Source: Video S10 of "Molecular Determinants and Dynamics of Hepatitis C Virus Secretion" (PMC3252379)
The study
The authors combine RNA interference against host membrane-trafficking genes with live imaging of the hepatitis C virus (HCV) core (capsid) protein in human hepatoma Huh-7.5 cells, to study how the virus leaves the cell.

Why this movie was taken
It is one of a set filming core together with different host markers. Cells were electroporated with RNA of an infectious HCV (J6/JFH1) carrying a tetracysteine tag in core (TC-core), transfected 48 h later with GFP-VAMP1, and imaged at 72 h. Red: TC-core, labelled with the biarsenical dye ReAsH. Green: GFP-VAMP1, a v-SNARE found on secretory vesicles. No drug or siRNA is mentioned. Single panel, a small cropped region of one cell, spinning disk confocal, 100× objective. The red and green channels were exposed one after the other (200 ms each), every 2 s, so a moving object may be slightly offset between colours. No clock or scale bar is visible in the frames supplied; the pixel size is not given.

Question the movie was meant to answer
How do the red and green puncta behave over time, and what relation, if any, is there between their positions and movements?

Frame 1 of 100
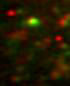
This is the secretory route of an HCV-infected hepatoma cell, which the virus probably borrows to leave. From other work, core is made at the ER and gathers on lipid droplets; capsids assemble nearby, bud into the ER lumen, acquire envelope and lipoprotein components, and pass through the Golgi into post-Golgi carriers. Motors haul such carriers along microtubules, and v-SNAREs such as VAMP1, facing the cytosol, pair with target-membrane SNAREs to drive fusion. A virion inside a VAMP1 vesicle should therefore appear as one diffraction-limited spot carrying both labels and moving as a unit, which is what the time series can test.

At the start, core occupies more than one kind of site. Two compact core puncta have little VAMP1 with them, so they may be core at assembly sites, on droplets, or in carriers lacking this SNARE. The brightest VAMP1 structure, probably a vesicle or small cluster, carries core signal toward one side, and another core punctum abuts weaker VAMP1 signal. The partial overlap could mean virus cargo, two neighbouring organelles, or movement between the sequential exposures. Fainter, diffuse patches of both labels are probably out-of-focus membranes, cytoplasmic protein or dye background. One frame shows proximity only; shared movement would be stronger evidence of co-transport.

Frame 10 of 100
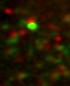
The VAMP1 carrier with core beside it stays parked for most of these 18 s, then shifts abruptly in the last 2 s step. Through frame 9 both signals hold the same place and partial overlap, which favours a lasting association over chance passing, probably a docked or tethered carrier. Then VAMP1 moves by about half its own width while core remains close to the old site, touching it. A motor may just have engaged: if core was exposed first, one moving carrier would look split like this. Alternatively, VAMP1 membrane is pulling away from a separate core structure. Whether core catches up will distinguish these.

The two compact core puncta lacking VAMP1 behave differently: one creeps a short way and the other barely moves, as expected for core that is anchored or not engaged with motors. The core punctum near weaker VAMP1 signal at the margin has left its starting position, but its path is unclear.

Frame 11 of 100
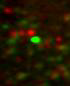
Core has followed the VAMP1 carrier, so the two probably travel together. Over this 2 s step the VAMP1 structure moves about one and a half of its own widths in nearly the direction it had started, and the bright core punctum leaves its old site and travels about three-quarters as far, still trailing it. This weakens the idea that VAMP1 membrane was pulling away from a fixed core structure. Neighbouring core puncta hardly move, so this is not drift of the cell; a microtubule motor is the likely driver, since core puncta in other HCV-infected cells ride microtubules and slow in nocodazole (PMC3197604), though no microtubules are labelled here.

The gap between the labels has widened to near separation. Sequential exposure, with core imaged first, would make one moving carrier look split this way, but a steady run and a delay of only a few tenths of a second would give a smaller gap. A fast burst, a longer channel delay, or core and VAMP1 on tethered, separate membranes could explain the rest. Renewed overlap when the pair stops would favour a single carrier.

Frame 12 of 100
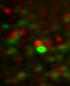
The core–VAMP1 pair is still running through the cytoplasm as a unit, which strengthens the case for co-transport. Over this 2 s step both signals travel a little more than one VAMP1 width along nearly parallel paths, with VAMP1 leading and core behind. Core covers slightly more ground, so the gap narrows but does not close. Two independent organelles would be unlikely to match direction and distance like this. The dimmer core puncta that lay beside it stay behind, and the other compact core puncta hardly move, so the run is specific to this carrier and probably motor-driven.

The remaining separation is roughly half the step. At steady speed, a delay of a few tenths of a second would explain only part of it. Core may therefore sit at the trailing side of a larger carrier, or in a membrane tethered to the VAMP1 vesicle; the off-centre core seen while the pair was parked fits either. A longer channel delay remains possible, so a pause is still the best test.

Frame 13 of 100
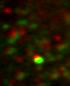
Core and VAMP1 now overlap again after the run, the result expected if they belong to one carrier. VAMP1 covers about one of its own widths in this 2 s step, much as before, while core travels farther and closes roughly half the gap, so their signals merge along the trailing side. The dim core beside the pair's previous position stays behind, and the other compact core puncta barely move, so this transport remains selective and probably motor-driven.

The gap shrank although the step length hardly changed, so average speed alone does not set it. Motor runs are often jerky; the carrier may have been moving slowly, or briefly paused, when the two channels were exposed. The remaining offset could be real, with core at one side of a larger carrier, as when it was parked. Two tethered membranes drawing closer remain possible. Whether the carrier has actually stopped cannot be told yet.

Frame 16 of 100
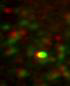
The core–VAMP1 carrier has ended its run and turned back, with core and VAMP1 staying together through the change. It first slows, advancing only about a quarter of a VAMP1 width, and the two signals overlap extensively. Over the next 2 s it reverses by a little over half a width, then continues more slowly and slightly sideways. This renewed overlap is what the pause was meant to test, and it favours one carrier, though tightly tethered membranes remain possible. Such reversals are common in microtubule transport, where opposing motors share a cargo; here a switch of motor or track is a guess.

Core now sits on one flank of VAMP1 instead of consistently behind it. A channel delay alone would put core behind along the return path, so part of this offset may reflect off-centre cargo or imperfect channel alignment. The compact core puncta lacking VAMP1 stay nearly still, so cell drift does not explain the reversal.

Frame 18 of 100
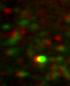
The core-VAMP1 carrier turns again, makes one short hop in the direction of its original run and then settles, with core rejoining VAMP1 at the new site. In the first 2 s VAMP1 shifts by about half its width, roughly at right angles to the line between the two signals, while core remains near its old place and is left trailing. In the next 2 s VAMP1 hardly moves, and core catches up to its earlier position on the same flank. This repeats on a smaller scale the lag seen at the start of the run, and fits one carrier with core exposed first. For a single rigid carrier, however, the hop must have fallen largely between the two exposures, so a flexible tether between separate membranes remains possible.

The offset at rest is much the same before and after the hop, so it is not just motion lag: core may sit off-centre, or the channels may be slightly misaligned. The compact core puncta lacking VAMP1 again stay nearly still.

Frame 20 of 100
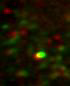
The core–VAMP1 carrier pauses, then steps back the way it came in its last hop, with core still attached. In the first 2 s VAMP1 barely moves while core draws in until the two overlap more fully. In the next 2 s VAMP1 shifts by about a third of its width, roughly across the core–VAMP1 axis, and core follows but reappears on its usual flank, now slightly behind. Core lagged on the other side in the outward hop, so the lag switches with direction, which again fits one moving carrier with core exposed first. The compact core puncta lacking VAMP1 stay almost in place, so the step belongs to this carrier.

The flank offset at the pause is close to what it was when the pair was first parked, and it varies here by only about a tenth of the VAMP1 width. That is too little to tell whether core moves within its compartment, so off-centre cargo and channel misalignment both remain possible. Short, halting steps that reverse suggest alternating motor pulling or a loosely tethered carrier, though neither is labelled here.

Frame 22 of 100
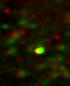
The core–VAMP1 carrier now creeps rather than hops, and at this gentler pace core keeps up. In each 2 s step VAMP1 moves by only about a quarter of its width, continuing across the core–VAMP1 axis. Core draws in during the first step until almost all of it lies within the VAMP1 signal, then travels with it in the second, with a slight bias to its usual flank. The trailing core signal seen after the last hop has almost gone, as expected if sequential exposure produced much of that lag.

Two steps of near-complete overlap while the carrier moves strengthen the case for core in or on one VAMP1-bearing carrier, though tightly apposed membranes below the resolution limit would look the same. The compact core puncta lacking VAMP1 stay almost in place, so cell drift is not carrying the pair. Slow motor pulling, or movement of a structure to which the carrier is tethered, could drive the creep.

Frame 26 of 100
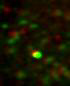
The core–VAMP1 carrier pauses again, then sidesteps and turns back along the line of its original run, still holding its core. VAMP1 barely moves for the first 2 s. It then shifts about a third of its width toward the flank where core usually sits, while core moves less, and the two overlap almost fully. Next VAMP1 turns roughly at right angles and takes two similar steps, opposite to its recent creep. Core drops behind on the first, showing as a cap on the trailing side, and largely catches up on the second, settling back toward its usual flank.

Movement toward core hides the offset and movement away exposes it, as expected if a fairly constant offset adds to lag from core being exposed first. Misalignment or off-centre cargo could supply the constant part. A flexible tether also remains possible. Core puncta lacking VAMP1 stay almost still, so the turn is the carrier's own, probably from changing motor pull or a new track.

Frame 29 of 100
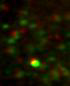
The core–VAMP1 carrier picks up speed on the course it took after its turn, and core goes with it. VAMP1 first nearly pauses, then moves about a third and then half of its width in successive 2 s steps. This gradual acceleration suggests renewed motor pulling, or release from something that was holding the carrier back.

Core's lag grows with the speed: it lies mostly within VAMP1 on its usual flank during the slow step, then shows again as a cap toward the trailing side in the fastest one. The sideways part of the offset persists throughout. That supports a fairly constant offset plus lag from core being exposed first, although a tether stretched by faster pulling would look similar.

A second, much dimmer spot carrying both labels is also moving. It lies in the otherwise empty cytoplasm behind the bright carrier and creeps about half a bright-carrier width in these 6 s, in nearly the same direction, with core and VAMP1 together. Several weaker VAMP1 vesicles with little core stay nearly in place, as do most core puncta lacking VAMP1. The two moving structures here both carry core and VAMP1, but two cases do not show that core causes the movement.

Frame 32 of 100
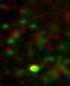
The core–VAMP1 carrier loses speed but keeps its course, and core closes up on it again. After the half-width step, VAMP1 moves by less than a fifth of its width, then by about a quarter in each of the next two steps. The earlier acceleration was therefore a brief burst rather than the start of a sustained run, as expected from intermittent motor pulling or drag from the crowded cytoplasm.

Core's trailing cap disappears as the carrier slows, leaving core mostly within VAMP1 on its usual flank; only a thin trailing rim returns at the end. A lag from core being exposed first explains this, though a relaxing tether would too. The flank offset lies across the path, so lag cannot produce it. Several nearly stationary core–VAMP1 spots have core on that same side by a similar amount, which makes channel misalignment the likelier source, although off-centre cargo is not excluded.

The dim second pair creeps on and then seems to break into a run: within one 2 s step its VAMP1 appears about a bright-carrier width ahead while its core has gone less than half as far, the same core-behind split the bright carrier showed. It then fades from view, so where it goes is unknown. Neighbouring weaker VAMP1 vesicles remain nearly in place.

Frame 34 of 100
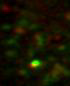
The core–VAMP1 carrier pauses on its recent course and then doubles back, taking core with it. In the first 2 s VAMP1 only edges away from core's usual flank, and their overlap shrinks. In the next step VAMP1 moves a little over half its width back the way it came, with core following a shorter distance. Opposing motors or a brief release from a tether could produce this further reversal, but neither is visible here.

Core's trailing cap switches to the opposite side with the new direction, while its flank bias remains. A fixed offset alone cannot do that; lag from core being exposed first, added to the offset, can. A flexible tether would also trail.

The core punctum most removed from the carrier barely moves, ruling out whole-cell drift. Another core signal, nearer weak VAMP1 vesicles, appears displaced, but neighbouring dim core makes its path uncertain. Those vesicles fade and partly return, more likely from focus or compression than fusion.

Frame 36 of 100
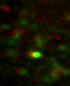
The core–VAMP1 carrier sustains its return run instead of making a single backward hop, and it leaves no bright core behind. In each 2 s step VAMP1 moves a little under half its width in nearly the same direction, slower than the reversal itself but steadier than the earlier halting steps. That suggests continued motor pulling along one track, though a moving tether could do the same.

Core first drops back as a separate trailing cap, then closes up on its usual flank with no visible lag, although VAMP1's step is almost unchanged. Average speed therefore does not set the lag; if core is exposed first, the carrier may have been nearly still during the second pair of exposures. A tether recoiling would look similar. One caution is that the carrier has reached a dim patch of mixed signal already in its path, which may add to the apparent flank core. The distant core punctum stays put, so this is not cell drift.

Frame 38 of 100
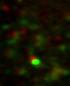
The core–VAMP1 carrier halts, then reverses once more with one of its faster steps since the initial run, and core follows with a clear lag. For the first 2 s VAMP1 stays almost in place with core overlapping its usual flank. It then moves roughly four-fifths of its width, undoing most of its return run, while core covers a shorter distance and reappears as a cap on the side it came from, still biased to that flank. The cap lay on the opposite side during the return. Sequential exposure with core first, plus the standing offset, explains both parts; a stretched tether remains possible. A motor engaging after a pause is the likely driver.

Only faint signal remains at the old site, so the dim patch I cautioned about contributed little bright core. Most other puncta barely move. Near the weak VAMP1 vesicles, the core smear separates again into the two neighbouring spots that were there before it blurred. This is not one punctum dividing, and it explains the apparent displacement I noted earlier.

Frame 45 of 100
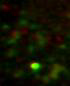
The core–VAMP1 carrier comes out of its fast step into a slow creep and then nearly parks, with core drawn back onto it. Over these 14 s VAMP1 advances only about half its width in total, mostly along the same course in steps of about a tenth of a width, ending with a similar-sized back-and-forth jiggle. Core catches up mainly in the first 4 s: its separate trailing cap shrinks to a rim, then merges into VAMP1 with a slight bias to its usual flank.

This is the longest near-complete overlap since the initial run began, and it fits one carrier whose apparent split came from speed plus sequential exposure. A tether that shortens when pulling stops is still possible. The motor may have disengaged, leaving the carrier held in crowded cytoplasm or loosely tethered. VAMP1 stays compact and bright, so there is no sign of fusion.

The two core puncta near the weak VAMP1 vesicles remain as neighbours, supporting my earlier reading against division.

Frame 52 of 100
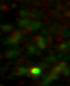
The core–VAMP1 carrier stays nearly parked for about 8 s, then makes another short hop and settles again with its core. While parked, VAMP1 moves back and forth by about a seventh of its width without net progress, as expected for a loosely tethered or confined vesicle. It then shifts about a third of its width in 2 s, again across the core–VAMP1 axis, and slows to almost nothing over the next 4 s. A motor briefly re-engaging, or a tether giving way, could cause this.

Core appears as a separate trailing cap only on the hop and is back within VAMP1, toward its usual flank, 2 s later. This repeats the pattern expected from core being exposed first, though an elastic tether still fits.

A dimmer patch carrying both labels changes from a broad shape to a slanted streak. It may be a reshaping membrane or several vesicles moving near the focal plane, so its overlap is weaker evidence of co-transport. The distant core punctum stays put.

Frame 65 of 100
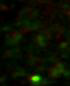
Another dim core-VAMP1 carrier probably makes a run of its own. The pair lies between the bright carrier and the weak VAMP1 vesicles. It edges toward the bright carrier, then in one 2 s step its VAMP1 appears about two bright-carrier widths back the other way while core is still near the old site; core joins it there 2 s later. It then returns over about 10 s and settles near its starting place. The old site empties as the new spot appears, which favours one shuttling carrier, though dim signal and focus changes leave its identity uncertain. Core lags on the outward jump and sits on the trailing side on return, so the lag reverses with direction, as core-first exposure predicts and the bright carrier has shown.

The bright carrier jitters for about 10 s, including one step back of a third of its width, then moves nearly one width across the core-VAMP1 axis over 12 s, slowing to a stop. Core shows as a trailing rim early, then merges onto its usual flank. Motor pulling that fades, or a tether reaching its limit, could explain this. VAMP1 stays compact and bright, giving no sign of fusion.

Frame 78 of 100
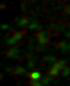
The bright core-VAMP1 carrier makes another slow reversal, still holding its core. VAMP1 first drifts about a third of its width over 8 s, edges back, then shifts roughly half a width within 6 s, passing its starting place and almost parking again. Competing motors or a flexible tether could each produce this shuttling over a short stretch of cytoplasm; the weak VAMP1 vesicles keep their places, so the cell is not drifting.

Core keeps to its usual flank in both directions, with little trailing cap, as expected at slow speed. That again points to a standing offset from off-centre cargo or channel misalignment.

Dim signal, mainly VAMP1, lies just beyond the site the carrier vacated. It is probably a neighbour the bright vesicle had masked, though shed membrane cannot be excluded. The mixed patch to the carrier's side again narrows into a slanted streak, while several weak VAMP1 vesicles sharpen together at the end, which suggests focus or compression rather than recruitment of VAMP1.

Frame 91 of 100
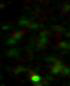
The bright core-VAMP1 carrier stays almost parked for about 24 s, then takes a short step with its core still attached. While parked, VAMP1 creeps by only about a tenth of its width and core lies largely within it, toward its usual flank. In the last 2 s it moves about a quarter of a width, back toward the site it had vacated. A briefly engaged motor or the pull of a flexible tether could do this, and repeated returns to the same short stretch suggest confinement rather than directed delivery.

Core reappears as a faint rim on the trailing side only with this step, as core-first exposure predicts; a tether could look similar. The dim VAMP1 signal beyond the carrier persists at the end, which leans toward a neighbouring membrane rather than shed material.

The weak VAMP1 vesicles largely hold their places, and the slanted mixed patch broadens and narrows without clear travel. The bright VAMP1 signal remains compact, so fusion is still not evident.

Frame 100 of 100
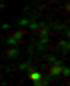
The bright core-VAMP1 carrier makes one more out-and-back trip, still bound to its core. After a near pause it resumes its earlier course, moving about a third of a width in 4 s toward the dim VAMP1 membrane. It then turns and retraces its path, slowly at first and fastest in the last 2 s, ending about a quarter of a width past where this interval began. Alternating motors or a flexible tether could drive this. Weak VAMP1 vesicles hold their places, so the cell is not drifting.

Core's faint trailing rim swaps ends with direction while its flank bias persists, again fitting lag plus a standing offset. The dim membrane shows more clearly as the carrier retreats, as expected of a masked neighbour.

Repeated shared reversals make co-transport the best reading, though tightly joined membranes remain possible. Many VAMP1 vesicles lack clear core, and the carrier shows no sign of fusion, so virus release is not demonstrated here.

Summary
In this infected hepatoma cell, core probably travels on or in VAMP1-bearing carriers moved in bursts, as expected for motor-driven post-Golgi traffic; motors, microtubules and envelope proteins are unlabelled. In other HCV-infected cells core puncta ride microtubules and slow in nocodazole (PMC3197604). The bright core–VAMP1 pair stayed parked until about 16 s, then ran roughly four VAMP1 widths and slowed by about 26 s, with core trailing and then rejoining. It reversed near 28 s and repeatedly afterwards, including at about 32, 38, 48, 66 and 74 s, alternating pauses, short hops and slow shuttling; from 66 to 198 s its net advance was only a width or two. Dimmer pairs also moved: one crept about a width from 44 to 58 s, then jumped and was lost, and one probably made an out-and-back trip from about 102 to 120 s. Weak VAMP1 vesicles, clear by about 20 s, held their places to the end. One marginal core punctum crept nearly one VAMP1 width in the first minute, while the other hardly moved. Fusion was not evident.

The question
The movie answers this partly. Core and VAMP1 on the bright carrier share parking, runs and reversals (frames 9–16, 32–38, 91–100), so co-transport is the best reading, and the dim pairs behave alike (frames 23–31, 53–61). Their overlap is partial for two reasons. Core trails in proportion to speed and switches sides at reversals, as a fixed delay of about 0.8 s would produce; that exceeds one 200 ms exposure but fits the 2 s cycle if core was exposed first. Core also keeps a flank offset that several stationary spots share, so channel misalignment is its likeliest source. The association is not general, since early compact core puncta lack clear VAMP1 (frame 1) and several VAMP1 vesicles lack clear core (frames 16–45). Core fades across the field to about a sixth of its starting level, probably from bleaching, so late absence of core means little. Tethered membranes, assembled virions and release remain unresolved.

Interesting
1. The bright carrier makes one fast run, then shuttles and halts. Vesicles carrying purified dynein and kinesin-3 pause and reverse without other regulators (PMC10662051), so opposing motors could suffice; crowded cytoplasm or a tether near a target could also hold it. The pattern is clear, but the cause is a guess. Label microtubules, film faster with simultaneous channels, and inhibit dynein or kinesin-1 acutely.

2. Weak VAMP1 vesicles keep the same arrangement from about 20 to 198 s, to within a tenth of the bright carrier's width, while that carrier moves past. They may be docked or held on a stationary compartment. I am sure of their immobility, not of its cause. Add plasma-membrane, endosome and Golgi markers, and use TIRF to test for docking.

3. One core punctum stays beside a weak VAMP1 vesicle (frames 16–45). Other stationary pairs are offset the same way, so misalignment probably accounts for part of the gap; a contact between an assembly site and a secretory vesicle, or off-centre cargo, remains possible. Confidence is low. Calibrate with multicolour beads, then label lipid droplets and E2 and use correlative electron microscopy.

